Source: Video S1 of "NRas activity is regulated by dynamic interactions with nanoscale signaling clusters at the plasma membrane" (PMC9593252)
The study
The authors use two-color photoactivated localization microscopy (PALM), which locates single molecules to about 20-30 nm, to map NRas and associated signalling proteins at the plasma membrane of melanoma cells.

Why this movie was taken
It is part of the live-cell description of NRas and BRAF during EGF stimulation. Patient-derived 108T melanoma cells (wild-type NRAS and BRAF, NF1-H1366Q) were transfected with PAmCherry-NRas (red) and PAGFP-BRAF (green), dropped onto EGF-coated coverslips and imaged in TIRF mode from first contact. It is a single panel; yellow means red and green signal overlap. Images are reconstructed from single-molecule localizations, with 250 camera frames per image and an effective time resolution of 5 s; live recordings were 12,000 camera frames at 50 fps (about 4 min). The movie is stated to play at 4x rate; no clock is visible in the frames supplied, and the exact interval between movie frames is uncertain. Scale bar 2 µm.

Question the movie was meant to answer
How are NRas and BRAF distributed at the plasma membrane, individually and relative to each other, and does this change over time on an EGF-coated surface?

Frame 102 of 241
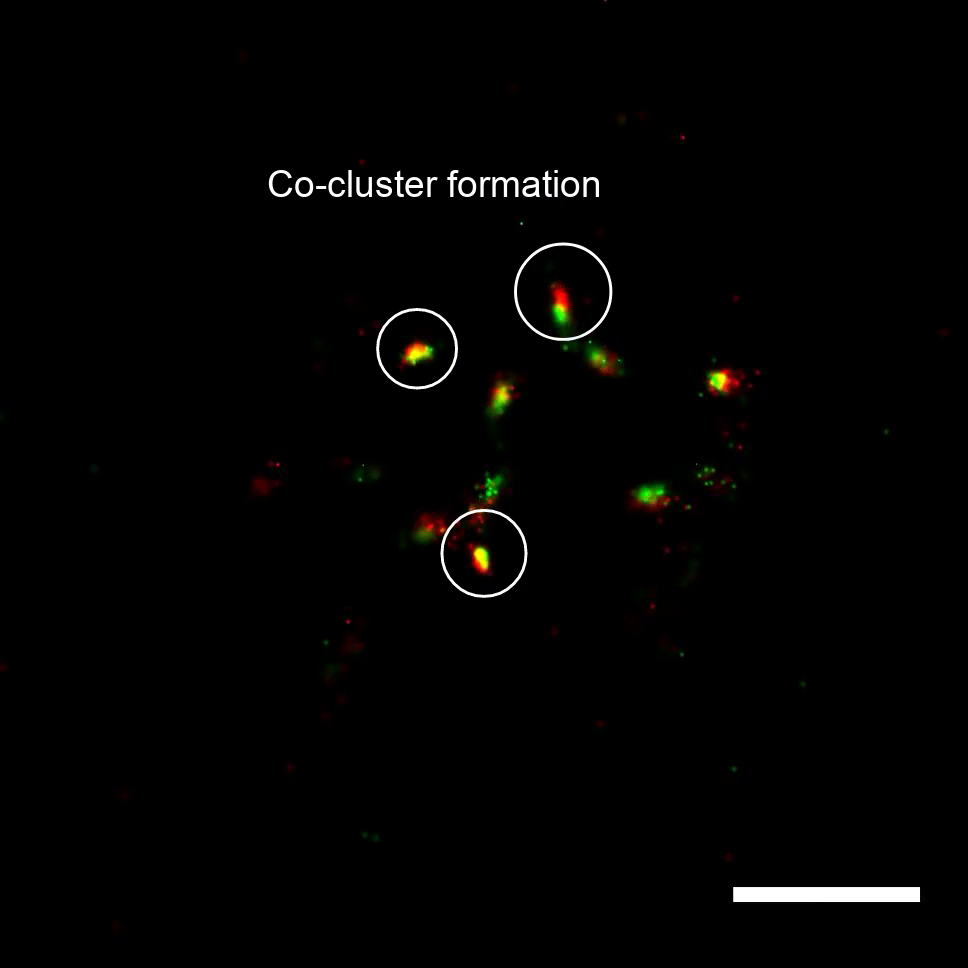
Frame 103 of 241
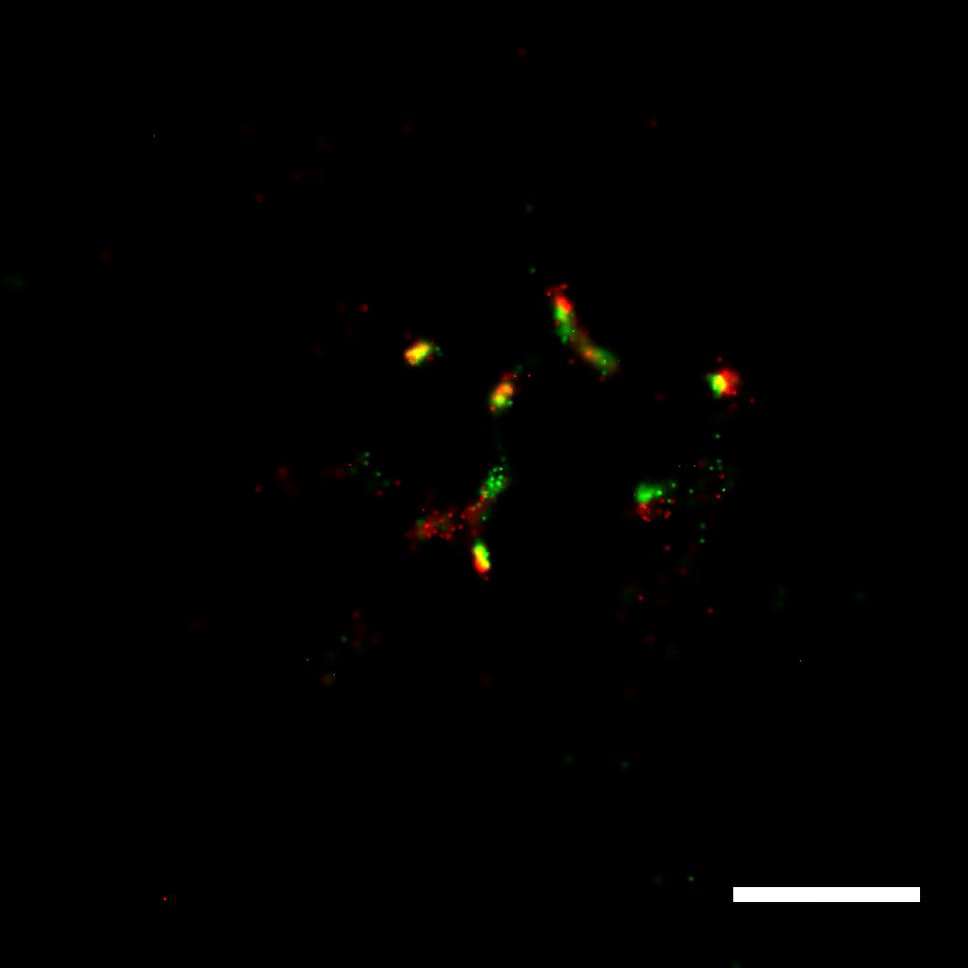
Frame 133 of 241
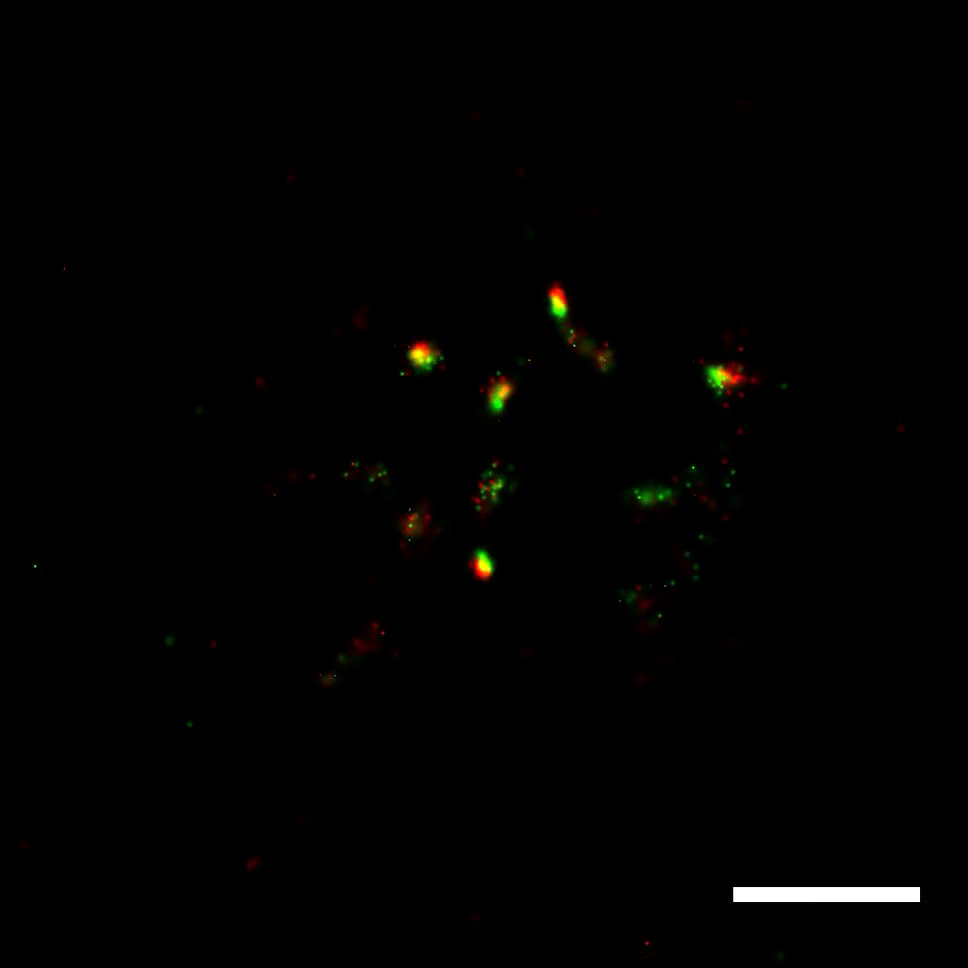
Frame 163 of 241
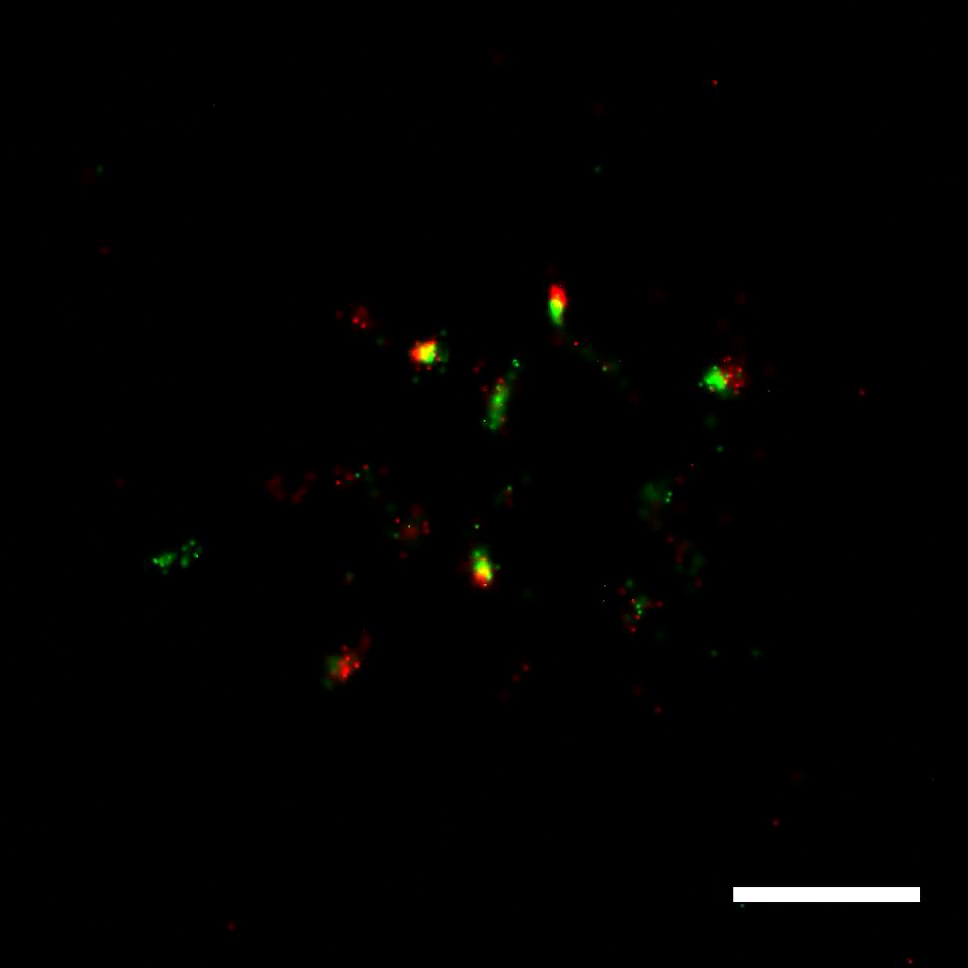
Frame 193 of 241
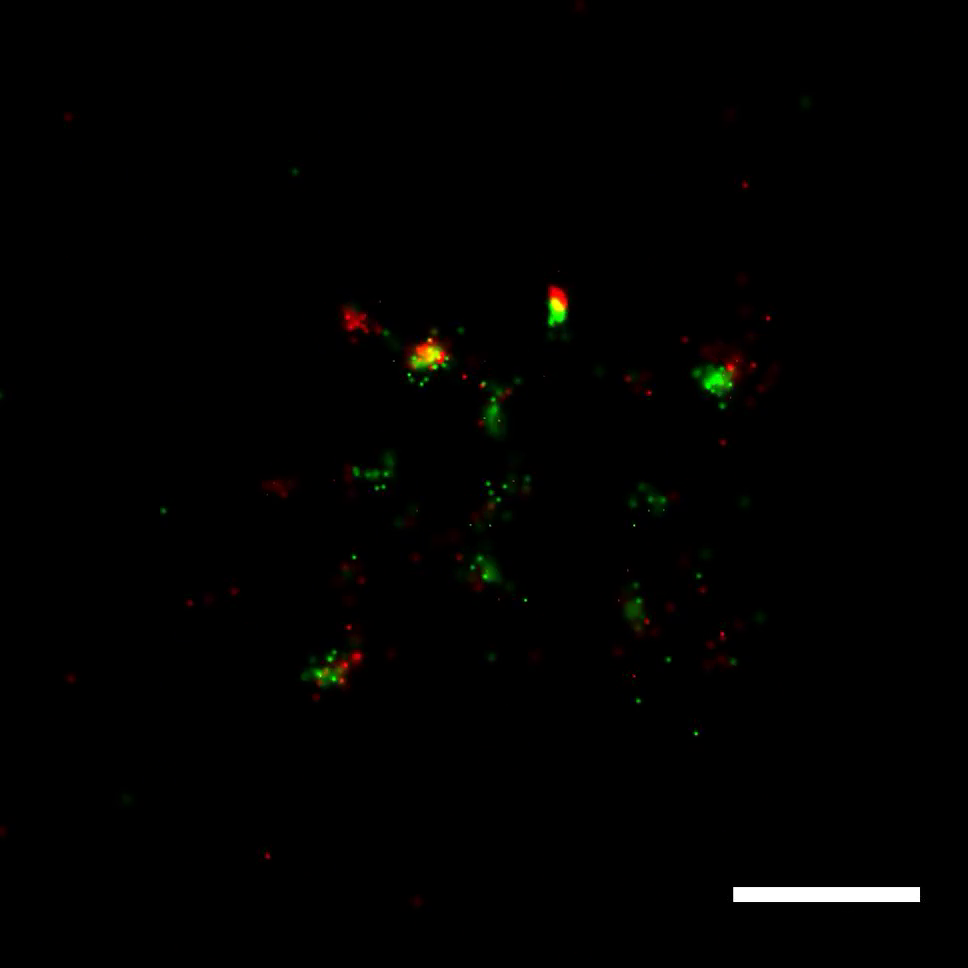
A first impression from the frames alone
BRAF patches outlast NRas when co-clusters dissolve, the opposite of the simple Ras-GTP release model. Seen: the lower early cluster becomes a BRAF-rich streak (frames 102-133). The upper early cluster keeps a compact BRAF body while NRas frays into scattered molecules on its outer side (117-241). The ridge-end cluster (186-193) and the middle site (163, 206) also end BRAF-rich. Established: BRAF is cytosolic and is normally held at the membrane by Ras-GTP, so Ras inactivation should remove BRAF first or leave NRas behind. Inference: BRAF may be held by endogenous unlabelled Ras, lipids, dimerization or a scaffold, with NRas the more mobile partner. Membrane lifting is a poor fit as the sole cause: at a matched angle, the evanescent field reaches deeper at the longer wavelength used for PAmCherry, so lifted membrane should lose BRAF signal first. NRas increases at other sites (left periphery), so global PAmCherry bleaching does not explain it; local depletion of activatable PAmCherry could.

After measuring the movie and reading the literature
BRAF outlasts NRas at some dissolving clusters
In one melanoma cell, all four named membrane sites end richer in BRAF than in its partner NRas, but across every bright patch that fades BRAF leaves last in only three of six, and the source paper already states and plots the NRas-first order.

Cells dropped onto an EGF-coated surface form small membrane patches that contain NRas and the kinase BRAF. The first reader reported that as patches dissolve, BRAF stays longer, against the simple view that active Ras holds it there.

The count that limits this comes first. Unselected detection found 17 sites; six bright ones lost half of both signals. BRAF left last in three of six. In the others NRas left last: clearly at the left arm, less surely at the top of the ridge and a site near the top cluster. So one cell gives no general rule. Decisive tests, such as swapping fluorophores, a Ras-binding mutant of BRAF, labelling all Ras or tracking, cannot be run on this movie.

At the four named sites the observation is real. The lower right co-cluster goes from a ratio of 1.30 to 0.42, with NRas halved by frame 117 and BRAF by 149. The ridge end (182, 200) and middle site (197, 236) follow the same order, at all window sizes, and close-ups of the lower and ridge-end sites show a green body as red molecules scatter. The upper site differs: NRas falls to 58% while BRAF rises to 143%, so BRAF is added there rather than left over.

Two neighbouring co-clusters keep their ratio and the whole-cell ratio is steady, which rules out global bleaching and rescaling. Three sites carried more cumulative NRas signal than the fading ones without halving, so one shared label budget does not explain the loss; site-specific exchange still could. Membrane lifting should dim BRAF first.

The cause is untested. Endogenous Ras is invisible, so loss of labelled NRas is not loss of Ras. Membrane lipids may help, as Raf-family domains bind them. Against a Ras-free platform, lonafarnib lowers BRAF density in fixed cells of the same line.

The source paper already has the main result: 'reduction in NRas, and then in BRAF'. Fig 2D-E and Fig 3A-D show two clusters ending BRAF-rich. Fig 3F overlays 41 clusters without readable order. The group's 2025 paper cites it for BRAF recruitment that can precede or 'supersede' NRas, which fits the mixed count here.

I conclude that the named sites are confirmed and the order is in print; the general claim is not supported here and the mechanism cannot be told. What remains new is the mixed count and one site gaining BRAF as NRas leaves.

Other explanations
1) Order varies by site, with the reader picking BRAF-rich ones (about 50%, compatible with real shifts at those sites). For: 3 of 6; 2025 paper by the same group says BRAF recruitment may 'precede or supersede' NRas. Against: both figure examples are NRas-first, and top of ridge still ends BRAF-rich (0.88 to 0.39).
2) Local depletion of activatable PAmCherry-NRas (about 15%). Tested: cumulative NRas signal at half-fall was 22,600, 37,800 and 47,100 at the three sites, yet left co-cluster, top and upper sites passed 91,400, 78,200 and 70,100 without halving. This rejects one common label budget; differing exchange rates are not excluded.
3) Global bleaching or display rescaling: rejected by the steady whole-cell R/G.
4) Membrane lifting as sole cause (about 10%): at a matched angle 488 nm penetrates less (optics), so BRAF should dim first; BRAF also rises at the upper site. Actual angles are not given in the text read.
5) Blinking or grouping differences (Table S1): could stretch a sparse tail, but would not leave neighbours matched. Localization precision and intensity are similar for the two labels (Fig S1B,F).

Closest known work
PMC9593252 (source, opened): nearest; same experiment, states and plots NRas then BRAF. What is left as new: a per-site count with exceptions, and one site gaining BRAF while losing NRas.
PMC12692423 (same group, 2025; passages opened): cites the source for BRAF recruitment that 'could either precede or supersede NRas', matching the mixed order; its live data are NRas-PI3K.
PMC12540644 (passages opened): DA-Raf, an A-Raf splice form, binds phosphatidylserine as well as Ras; a possible mechanism, no dissolution timing.
PMC5981303 (passages opened): simulations and NMR show the RAF Cys-rich domain anchoring to membrane; no order of loss.
PMC10902389 (abstract only): lipids drive KRAS4b-RAF1 RBDCRD nanoclusters; different proteins, no sequence.

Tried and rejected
Generalising to all dissolving clusters: rejected, 3 of 6. A check failed (memory); a check windows were vertically offset by the contact-sheet header and were redone in a check. Global bleaching and display rescaling rejected. A single common label budget rejected. Window-size dependence and single-frame noise rejected. Upper site left out of lag statistics because BRAF rises. Bootstrap lag at top of ridge is -16 frames (-25 to +1) and at left arm -101 (-115 to -57), both against the reading. The brightening of the lower site from frame 43 to 44 affects both channels while the circle is still drawn, so masking does not cause it; cause unknown, before the event. No positive autocorrelation between frame differences suggests independent frames of about 1 s; inferred.

